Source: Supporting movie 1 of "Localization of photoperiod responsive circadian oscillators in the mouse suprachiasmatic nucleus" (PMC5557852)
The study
The authors keep adult reporter mice under long (18 h light, 6 h dark; LD18:6) or short (LD6:18) days for 3-5 weeks, cut horizontal brain slices through the SCN, and image clock gene reporters in culture to compare SCN regions. Horizontal cutting keeps anterior and posterior SCN in the same slice.

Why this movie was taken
It is one of four example recordings (two reporters, two day lengths). This one is a 100 µm slice from a Per1-luc mouse kept in LD18:6. Grey-level brightness is bioluminescence from luciferase reporting Per1 expression; no fluorescent marker is used. Single panel; top is posterior SCN, bottom is anterior. Images are 1 h apart over culture days 1, 2 and 3; the printed counter runs from 0 to 71, consistent with hours. The clock time of frame 0 is not stated. A scale bar is drawn in the first frame, but its length is not given.

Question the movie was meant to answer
How does Per1-luc signal vary over time across the slice, and does its timing or strength differ between places?

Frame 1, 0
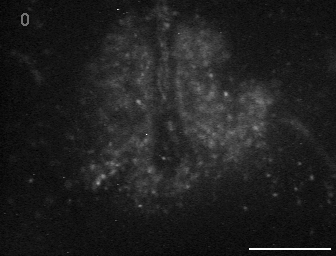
The slice holds the paired suprachiasmatic nuclei, the mouse's central circadian clock, on either side of the midline third ventricle. In each SCN neuron, CLOCK and BMAL1 drive Per1 transcription until PER and CRY proteins accumulate and repress it, giving a cycle of about 24 h. Luciferase turns that promoter activity into light and decays fast enough to follow it. Neurons synchronise one another through VIP, other peptides and GABA, yet regions need not peak together. In other work, long days spread SCN phases more widely, which may be how the network encodes day length. This slice, now without light input, should show whether posterior and anterior cells carry different phases after LD18:6.

At this first hour, Per1 drive is low to moderate and patchy. Dim, grainy signal flanks the dark ventricular cleft along most of the posterior-anterior axis, with a few cell-sized spots standing out. One side is more active in its posterior and lateral tissue, while the other has its brightest cluster anterolaterally; unequal cutting or tissue health could explain this as well as phase. The faint lines within the cleft are probably its lining. A single frame cannot tell rising from falling expression, so these differences are not yet timing differences.

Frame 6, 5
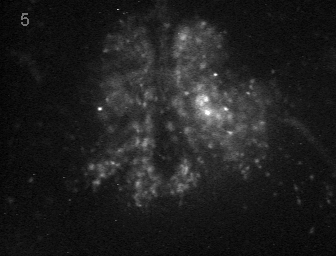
Per1 transcription is climbing in some cell groups while others stay flat or decline, so the slice is not moving as one oscillator. In the more active nucleus, a mid-slice cluster is already rising by hour 1, more than doubles, and is the brightest spot by hour 5. Its posterior-medial edge follows, mainly from hours 3-5. Cells on both sides of the anterior end of the ventricle also strengthen steadily. Meanwhile, the diffuse signal in that nucleus's far lateral tissue falls by about a quarter, mostly before hour 4, and the opposite anterolateral cluster changes little.

The rising cells are probably losing PER/CRY repression, letting CLOCK-BMAL1 drive the promoter again; the fading lateral tissue may be in its falling phase. Background and most quiet tissue also dip slightly in the first two hours, so part of that fade may be the signal settling after substrate was added, but a shared change cannot explain tissue that rises. The central group rises far more than its counterpart across the midline, so unequal cutting or health remains possible. No peak has passed yet, so the order of phases is provisional.

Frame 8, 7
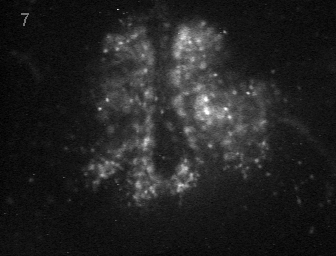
Per1 activation now involves most cells lining the ventricle, in both nuclei, while the early central cluster levels off. The posterior-medial tissue of the more active nucleus brightens sharply from hour 5 to 7, and the posterior tissue of its partner, nearly quiet before, also lights up with many cell-sized spots. Cells along the mid-slice ventricular edges and around its anterior end keep strengthening. The central group stays bright, but its surrounding glow recedes slightly, so it may be nearing its peak as repressive PER and CRY build up.

Similar posterior-medial timing across the midline favours a real phase pattern over unequal cutting, although the amplitudes still differ. The sequence could look like a spreading wave simply because neighbouring neurons hold staggered phases; coupling probably maintains that stagger, but the movie does not show signal passing between cells. The anterolateral cluster of the less active side now rises modestly, so its earlier flatness was probably a slow start.

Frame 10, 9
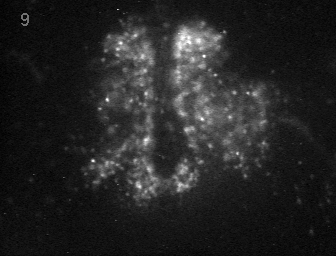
The central group of the more active nucleus has passed its Per1 peak while the posterior tissue of both nuclei is still climbing, so this is the first clear phase difference within the slice. The central cells lose their brightest spots mostly between hours 7 and 8, and by hour 9 the group is only a little brighter than its surroundings. Beside it, the arc of cells along the ventricle holds or strengthens, and posterior signal rises on both sides, most strongly in the more active nucleus. The anterior ventricular cells change little and may be near a plateau.

PER/CRY repression has probably closed the central cells' promoters, and luciferase turnover then lets the light fall. A fall next to rising neighbours is hard to blame on substrate or focus. A brief, CREB-driven Per1 response to slicing could look similar; a repeat about 24 h later would favour the clock. The lateral rim, which dimmed in the first hours, has turned upward: its glow gains about a quarter between hours 7 and 9 as the centre falls.

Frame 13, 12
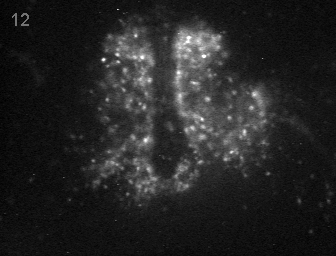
Per1 activity is now leaving the core of the more active nucleus and persisting along its margins. Core here names the central position only; no VIP or other stain shows that it is the anatomical core. This group keeps dimming until only scattered cells stand out, while the ventricular edge beside it strengthens into a narrow, continuous band and the lateral rim brightens, especially posteriorly. The rim dimmed during the first hours and was lowest around hours 3-5, so its cells are re-entering activation just as PER/CRY repression deepens centrally. Tissue settling in culture may also sharpen the ventricular band.

Posterior tissue is reaching its crest: on the more active side, the glow near the ventricle is strongest around hours 9-10 and then eases, and its partner's diffuse signal also softens. Individual posterior cells nevertheless brighten on both sides, so neighbours within a region are not fully aligned. Anterior ventricular cells decline in both nuclei, ending their plateau. The provisional order is therefore central, then anterior and posterior, with the lateral rim later.

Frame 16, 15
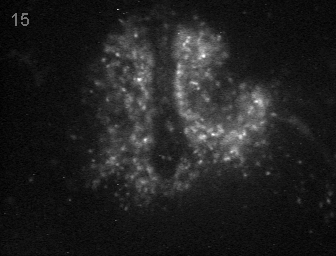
Per1 activity in the more active nucleus has shifted into a horseshoe of cells around a quiet core. The central group keeps dimming until only a few cells stand out, while the lateral rim and especially the anterior-lateral margin brighten and join the ventricular band, which no longer strengthens. The core peaked near hour 6, when the rim was only just leaving its trough, and now the core is low as the rim climbs. The peaks of these two populations may therefore lie many hours apart, with PER/CRY repression deep in one and lifting in the other.

Posterior tissue in both nuclei and the cells at the anterior end of the ventricle are dimming, so posterior cells are now past their crest. The partner nucleus fades broadly, apart from some cells near its mid-slice ventricular edge, and has no bright lateral crescent. A small patch at the posterior edge of its anterolateral tissue nevertheless begins to brighten, and may be the equivalent late group.

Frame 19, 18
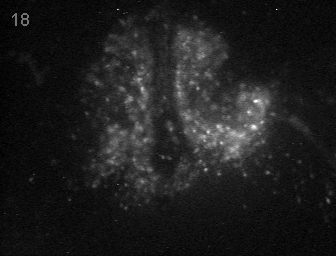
Per1 activity is now concentrating in the anterior-lateral tissue as the rest of the network moves deeper into repression. In the more active nucleus, posterior cells lose their bright spots and leave a dimmer, even glow, and the ventricular band fades steadily, so the horseshoe is reducing to its anterior-lateral arm. That crescent stays bright, and several of its lateral cells intensify. Its persistence beside falling tissue argues against substrate loss. PER/CRY repression has probably now reached the posterior and ventricular cells, some hours after the core, which stays low.

The partner nucleus also fades posteriorly, but its anterolateral patch keeps brightening into a broad area, mainly by hour 17, so it has a smaller late-phase group in a roughly matching position. Late activation on both sides favours regional phase over a cutting artefact. The crescent's glow has levelled off since about hour 16, so it is at its crest, roughly 10-12 hours after the core, but it has not clearly turned down.

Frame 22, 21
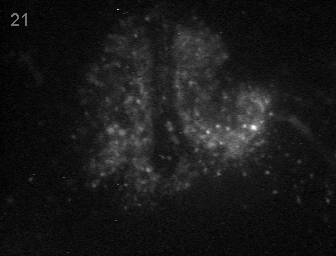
The late-phase crescent has now turned down, so Per1 drive is falling across nearly the whole network. Between hours 18 and 21 the crescent's diffuse glow falls by about a quarter, and one of its brightest lateral cells fades into its surroundings, placing the regional crest near hours 16-18, about 10-12 hours after the core's. Posterior tissue and the ventricular bands dim further on both sides, and the core stays low with no clear recovery.

Individual clocks remain staggered within this decline: one anterior-lateral cell in the crescent stays intensely bright, and several neighbours along its inner border persist. In the partner nucleus, the anterolateral patch holds up better than the tissue around it and is brightest near hour 19, so its late group may lag slightly behind the crescent. PER/CRY repression has probably now reached most late-phase cells. Some loss of substrate or slice health could add to so broad a fade, but it would not spare or brighten selected cells. Renewed core activation over the next several hours would support a circadian cycle.

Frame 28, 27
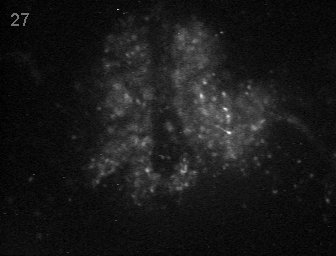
The core of the more active nucleus has switched Per1 back on, about a day after its first rise, as the late-phase crescent sinks into repression. Individual core cells lead: one brightens by hour 22, another by hour 23, and more join by hours 26-27, when the glow around them also rises. The first core rise was already under way by hour 1, so this repeat favours a circadian cycle over a one-off slicing response, though its peak is still to come. PER/CRY repression has probably decayed in these cells first.

The crescent's brightest cell fades mostly between hours 22 and 24, and its diffuse signal reaches its low around hours 25-26, only a few hours after the core's. Core and crescent are thus both dim around hours 22-24, although they peak far apart; the crescent falls faster than it rose. Anterior ventricular cells re-brighten from about hour 25, and posterior cells begin to by hour 27. The partner's central tissue also rises, suggesting that it has an early-phase core too. One core-border cell shows a thin process from hour 23, probably a neurite filled with luciferase.

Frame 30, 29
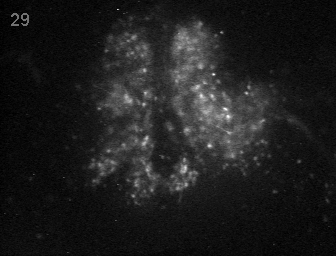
Per1 activation is spreading from the early core cells to most of the network, repeating the first day's order. In the more active nucleus, the glow among the core cells rises steadily. Posterior-medial tissue beside the ventricle brightens through both hours, while the partner's posterior cells strengthen mainly in the second. Anterior ventricular cells also climb on both sides. Posterior tissue made its sharp rise around hours 5-7 on the first day, so this return after roughly 22-24 hours gives a second region that repeats, further weakening the slicing-response explanation. CLOCK-BMAL1 has probably regained these promoters as PER/CRY decays.

Individual core clocks remain staggered. The cell with the thin process loses much of its soma signal between hours 28 and 29, although the process stays faintly visible, while another cell at the core's posterior-lateral edge switches on strongly. Its early fall probably reflects returning repression, though cell-specific damage could do the same. The crescent stays comparatively dim, still out of phase with the core.

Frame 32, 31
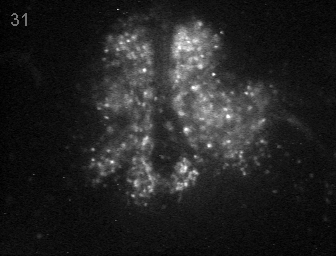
The core of the more active nucleus has stopped brightening and stands at its second Per1 crest, while the posterior and ventricular cells keep climbing, so the first day's phase difference is returning. Its glow levels off at hours 30-31, 24-25 hours after the first crest near hour 6. Individual core cells are already turning down: one lateral cell fades mostly between hours 30 and 31 while its immediate neighbour stays bright, and the cell at the posterior-lateral edge that had just switched on is still strengthening. PER/CRY repression is probably beginning to return in the earliest of these cells. In the partner's central group the brightest cell fades as others brighten, so that group is also staggered.

Meanwhile, posterior tissue brightens steadily in both nuclei, the ventricular arc beside the core strengthens, and anterior ventricular cells gain too. A few cells along the lateral and anterior-lateral rim also brighten, perhaps the first late-phase cells re-entering activation. The luciferase-filled process is no longer distinguishable, as expected if its cell stays repressed.

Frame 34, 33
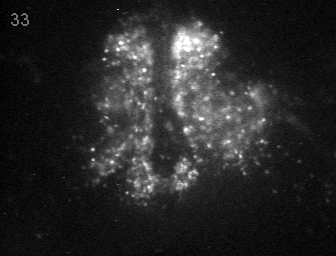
Per1 drive is shifting from the core to the posterior SCN as the two regions move in opposite directions again. In the more active nucleus, posterior-medial cells strengthen through both hours and become the slice's brightest group. The partner's posterior cells also rise, with several lateral ones brightening sharply by hour 33. The same tissue was climbing at hour 9, so its timing repeats after about 24 hours.

The core meanwhile loses some of its diffuse glow and several bright cells, while the ventricular arc beside it strengthens, and the partner's central glow levels off. PER/CRY repression is probably deepening in these early cells while CLOCK-BMAL1 still drives Per1 posteriorly. Anterior ventricular cells rise more slowly than before and may be nearing their plateau.

The late-phase crescent is rising across its whole extent as the core falls: its lateral and anterior-lateral glow gains steadily, a posterior-lateral group stands out, and one partner anterolateral cell switches on by hour 32. The crescent's climb thus begins well before its crest would be due, as it did around hours 9-12 on the first day.

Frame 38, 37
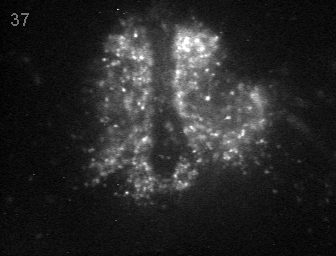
The more active nucleus has rebuilt its horseshoe of Per1 activity around a repressed core, as it did around hours 12-15, so this spatial pattern also recurs about a day later. Core glow falls steadily from hour 33 to 37, while the ventricular arc holds as a narrow band. The posterior-lateral rim strengthens and joins brightening anterior-lateral cells, confirming that the late-phase crescent is re-entering activation. PER/CRY repression is probably deepening in the core as it lifts along the rim. The band's return makes tissue settling a weaker explanation for its sharpness.

Posterior cells of both nuclei crest at hours 34-35, 24-25 hours after their first crest, and then begin to ease. This second crest is about a quarter brighter than the first, so the network has not damped so far. In the partner, central glow recedes and several posterior-lateral cells fade, while the anterolateral patch fills in. Anterior ventricular cells lose about a fifth of their signal.

Two core cells stay bright against their fading neighbours, one near the ventricular side and one more lateral, each with a faint thin process, probably a neurite. They crest near hours 35-37, so their clocks seem to run about six hours later than the core around them.

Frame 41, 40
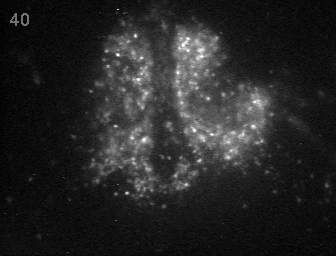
Per1 activity is moving from the posterior SCN into the anterior-lateral crescent, the same handover seen around hours 13-16 a day earlier. Posterior cells are now clearly past their second crest: in the more active nucleus their diffuse glow and brightest spots fade steadily from hour 37 to 40, and the partner's posterior-medial tissue dims too. The ventricular band also weakens. PER/CRY repression has probably reached these cells, as it did the core earlier.

The crescent meanwhile broadens inward as diffuse signal rises along its inner border, and several lateral cells strengthen. The partner's anterolateral patch holds at its high level while tissue around it falls, so late-phase activity recurs on both sides. Rising and falling regions side by side argue against substrate loss as the main cause.

The two late core cells are now declining. The lateral one loses most of its brightness by hour 39, the one nearer the ventricle about a third by hour 40, and their faint processes disappear, consistent with delayed crests rather than sustained activation. A partner posterior-lateral cell brightens while its neighbours fade, so phases still differ within regions.

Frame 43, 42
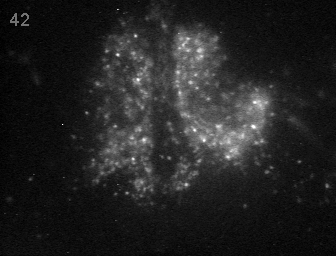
The anterior-lateral crescent now dominates Per1 output in the more active nucleus, reproducing the hour-18 pattern 24 hours later. Its anterior arm gains diffuse signal, and cells along its lateral and inner borders brighten, while posterior tissue in both nuclei and the ventricular band keep fading. Anterior ventricular cells also weaken. PER/CRY repression is probably deepening in these earlier regions while CLOCK-BMAL1 still drives the crescent, whose second crest looks close but has not visibly passed.

The core stays low, and its remaining late cell keeps fading. The crescent is cresting about 12 hours after the core's second peak, against 10-12 hours on the first day, so the two groups have not obviously resynchronised without light input. Coupling may hold that gap, but similar intrinsic periods could also preserve it over so few cycles.

The partner's anterolateral patch largely holds as its posterior tissue dims. Near the crescent's medial end, one cell fades by hour 41 while a neighbour brightens, so local phases remain staggered.

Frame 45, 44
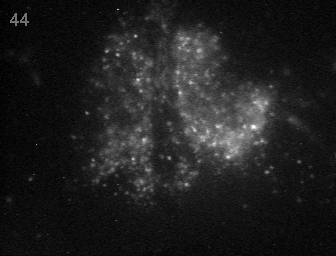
Per1 drive is now falling across most of the slice, leaving the anterior-lateral crescent as the main active group and itself just past its second crest. In the partner nucleus, posterior and central tissue dims through both hours until mainly isolated cells stand out. Posterior cells of the more active nucleus lose bright spots, its ventricular band thins into a few separate cells, and anterior ventricular cells weaken further. PER/CRY repression is probably deepening in all these regions.

The crescent keeps most of its diffuse glow, but its lateral arm has begun to dim, while its inner border and anterior arm peak near hour 43 and have only just eased. One bright cell on its lateral border fades by hour 44 and another at its medial end has dimmed by hour 43, while a lateral neighbour stays intense. This early downturn fits the one seen between hours 18 and 21 on the first day. The partner's anterolateral patch loses about a quarter of its signal, so both late groups turn down together. The core shows no distinct new bright cells, so its third activation has not visibly begun.

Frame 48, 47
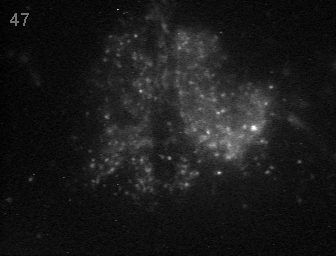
The late-phase crescent has now clearly passed its second Per1 crest, and the first core cells are starting a third activation. The crescent's diffuse glow weakens through all three hours, most plainly along its lateral arm. This places the crest near hours 42-43, about 25 hours after the first, so the late group keeps a circadian rhythm of its own. PER/CRY repression is probably returning there, while posterior and ventricular cells on both sides sink further and the partner's central and anterolateral tissue dims.

Against this decline, a pair of neighbouring cells at the core's anterior-lateral side brightens by hour 46 and persists. Single core cells led at hours 22-23 on the previous cycle, so the lead recurs after about 23 hours, although the surrounding glow has not yet risen. Phases remain staggered: one crescent cell stays intense as its neighbours fade, and an isolated cell just anterior to the crescent switches on by hour 46.

The posterior ventricular cleft, dark at the previous low around hour 24, now holds faint streaks about as bright as the tissue beside it. Lining cells with their own Per1 drive or tissue closing over the cleft could explain this.

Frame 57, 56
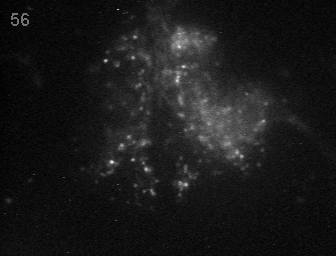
Per1 has gone through a third core activation and is now passing to the posterior and ventricular cells, so the regional order survives into a third cycle, at lower strength. In the more active nucleus, diffuse core glow builds from about hour 50, is strongest near hours 53-55 and eases slightly by hour 56, about 24 hours after its second crest. It reaches only about two-thirds of that crest, from a higher floor, so the swing is much smaller. The posterior-medial group strengthens from about hour 51 and is still climbing, while separate cells along the ventricle and around its anterior end brighten. PER/CRY repression is probably starting to return to the core as it lifts in these later regions.

The crescent's last intense cell fades mostly by hour 50 and its lateral arm dims, leaving this rim in its low phase apart from a few border cells.

The partner nucleus recovers mainly as scattered posterior, ventricular and anterolateral cells, with little central glow. Its early group may be damping, through weaker coupling, declining health or lower reporter output; a change in focal depth could also hide it.

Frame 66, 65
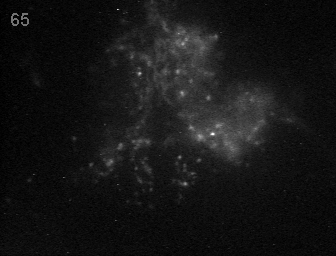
Per1 drive has left the core, and the anterior-lateral crescent shows a small late rise, so the handover begins a third time but only weakly. In the more active nucleus, core glow halves through the interval and its posterior-medial part becomes dark. The crescent's anterior arm gains only about 15% from its low near hour 60, by hours 63-65, while its lateral glow stays nearly flat. Posterior-medial tissue crests near hours 58-59, at about half its second-day level, then dims, and the ventricular cells fade mostly between hours 58 and 62. The order therefore persists at close to 24 hours, and PER/CRY repression is probably returning to each region in turn. The third cycle is much dimmer, perhaps through damping, weaker synchrony or substrate loss. Late cells that drift out of step would flatten the crescent's rise, but failing cells would too.

Single clocks stay staggered: a cell at the core's anterior-medial border peaks near hours 59-60, then a more lateral neighbour brightens from hour 62. In the partner, most posterior cells and an anterior cell fade, while one medial cell brightens by hour 65.

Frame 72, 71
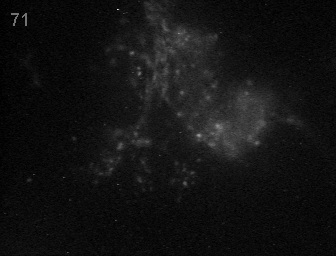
The anterior-lateral crescent is now the slice's main remaining Per1 source, but it is already past a weak third crest. Its brightest inner-border cell fades mostly between hours 66 and 68, and the glow along its inner border and anterior margin falls by about a fifth by hour 71, while the lateral glow is nearly flat and one lateral-border cell brightens until about hour 68. The crest fell near hours 63-65, some 21-23 hours after the second, though so shallow a peak is timed poorly. Posterior tissue beside the ventricle and the anterior ventricular cells sink further, probably under PER/CRY repression. A fourth core activation is not yet clear.

Strands in the posterior ventricular cleft hold their light while the neighbouring tissue fades, so they now stand out. Lining cells may keep their own phase, but tissue closing over the cleft could also explain it.

Over three cycles the order of core, posterior and ventricular cells, then crescent recurs at roughly 24 hours, despite lower output and a faint last crescent peak. Timing therefore differs by region without light input; whether long days created that spread requires the short-day slices.

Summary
SCN neurons make daily rhythms when CLOCK-BMAL1 drives Per1 and accumulating PER/CRY proteins then repress it; coupling keeps the cells in ordered but unequal phases. Here luciferase light reports only the Per1 promoter, so the repression steps are inferred. Core and crescent are names for position, since no cell type is marked.

In the more active nucleus, the core peaked first, near hour 6, followed by anterior ventricular, posterior and mid-slice ventricular cells around hours 9-12. The anterior-lateral crescent peaked around hours 16-18, while the core was low. Core cells restarted from hour 22, and their glow crested near hours 30-31. Posterior tissue peaked around hours 34-35 and the crescent near hours 42-43. A third core crest came near hour 54, posterior tissue followed near hours 58-59, and the crescent made only a shallow peak near hours 63-65. The partner nucleus showed similar posterior timing and a smaller late anterolateral group, but its central rhythm was absent by the third cycle. Output did not fall steadily: the second cycle was brighter than the first in both nuclei, then the third dropped to about half of the second in the more active nucleus and a third in the partner, through damping, lost synchrony, poorer health or substrate loss.

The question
The movie answers the timing question clearly for this slice: Per1 cycles at roughly 24 hours in the regions that can be followed, but they peak at different times. At hours 15 and 42 the crescent is active around a quiet core; at hour 31 core and posterior tissue are active while the crescent is comparatively dim. In each of the first two cycles, 90% of the active tissue peaked across 10-12 hours. The order repeats over three cycles, weakly in the last, which one slicing response cannot explain.

It answers the strength question only partly. Posterior tissue makes the brightest regional peaks, with the core rivalling it on the first day and the crescent lower, and one nucleus outshines the other, but cutting, depth and cell health affect brightness. In the study's companion short-day Per1-luc slice, 90% of the tissue peaked within 4-5 hours, with no early centre, so the wide spread fits long days. With one slice per condition, this is not proof. Other work found that 20-hour days shift the SCN core about 12 hours earlier but the shell only about 3.5 hours (PMC4489020), which would make a centre like this one lead.

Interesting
1. Strands in the posterior ventricular cleft are visible at hour 0, absent through the low around hours 22-28, and clear again from about hours 42-48 to the end. They are missing when neighbouring neurons are dimmest on the first cycle, which argues against a simple opposite-phase clock. Ependymal cells have their own PER2 rhythm in hypothalamic slices (PMC2745382), so lining cells remain possible, as does tissue closing over the cleft. Confidence is low. Vimentin staining after imaging, with cell-specific reporters, would test this.

2. Core and crescent peaks stay about 10-12 hours apart for two cycles and roughly so in a weak third, yet after the first cycle their troughs were only about 4 hours apart. The core rises fast and the crescent slowly, so they are not mirror images. Coupling may hold the gap, or similar periods may simply preserve it. The gap itself is well supported, its cause is not. Blocking VIP or GABA signalling, or cutting between the groups, would separate these explanations.

3. Two core cells with thin processes crested about six hours after their neighbours, near hours 35-37. They could be weakly coupled or distinct neuron types, but two cells are slender evidence. Single-cell tracking with VIP and AVP staining would show whether such outliers recur.

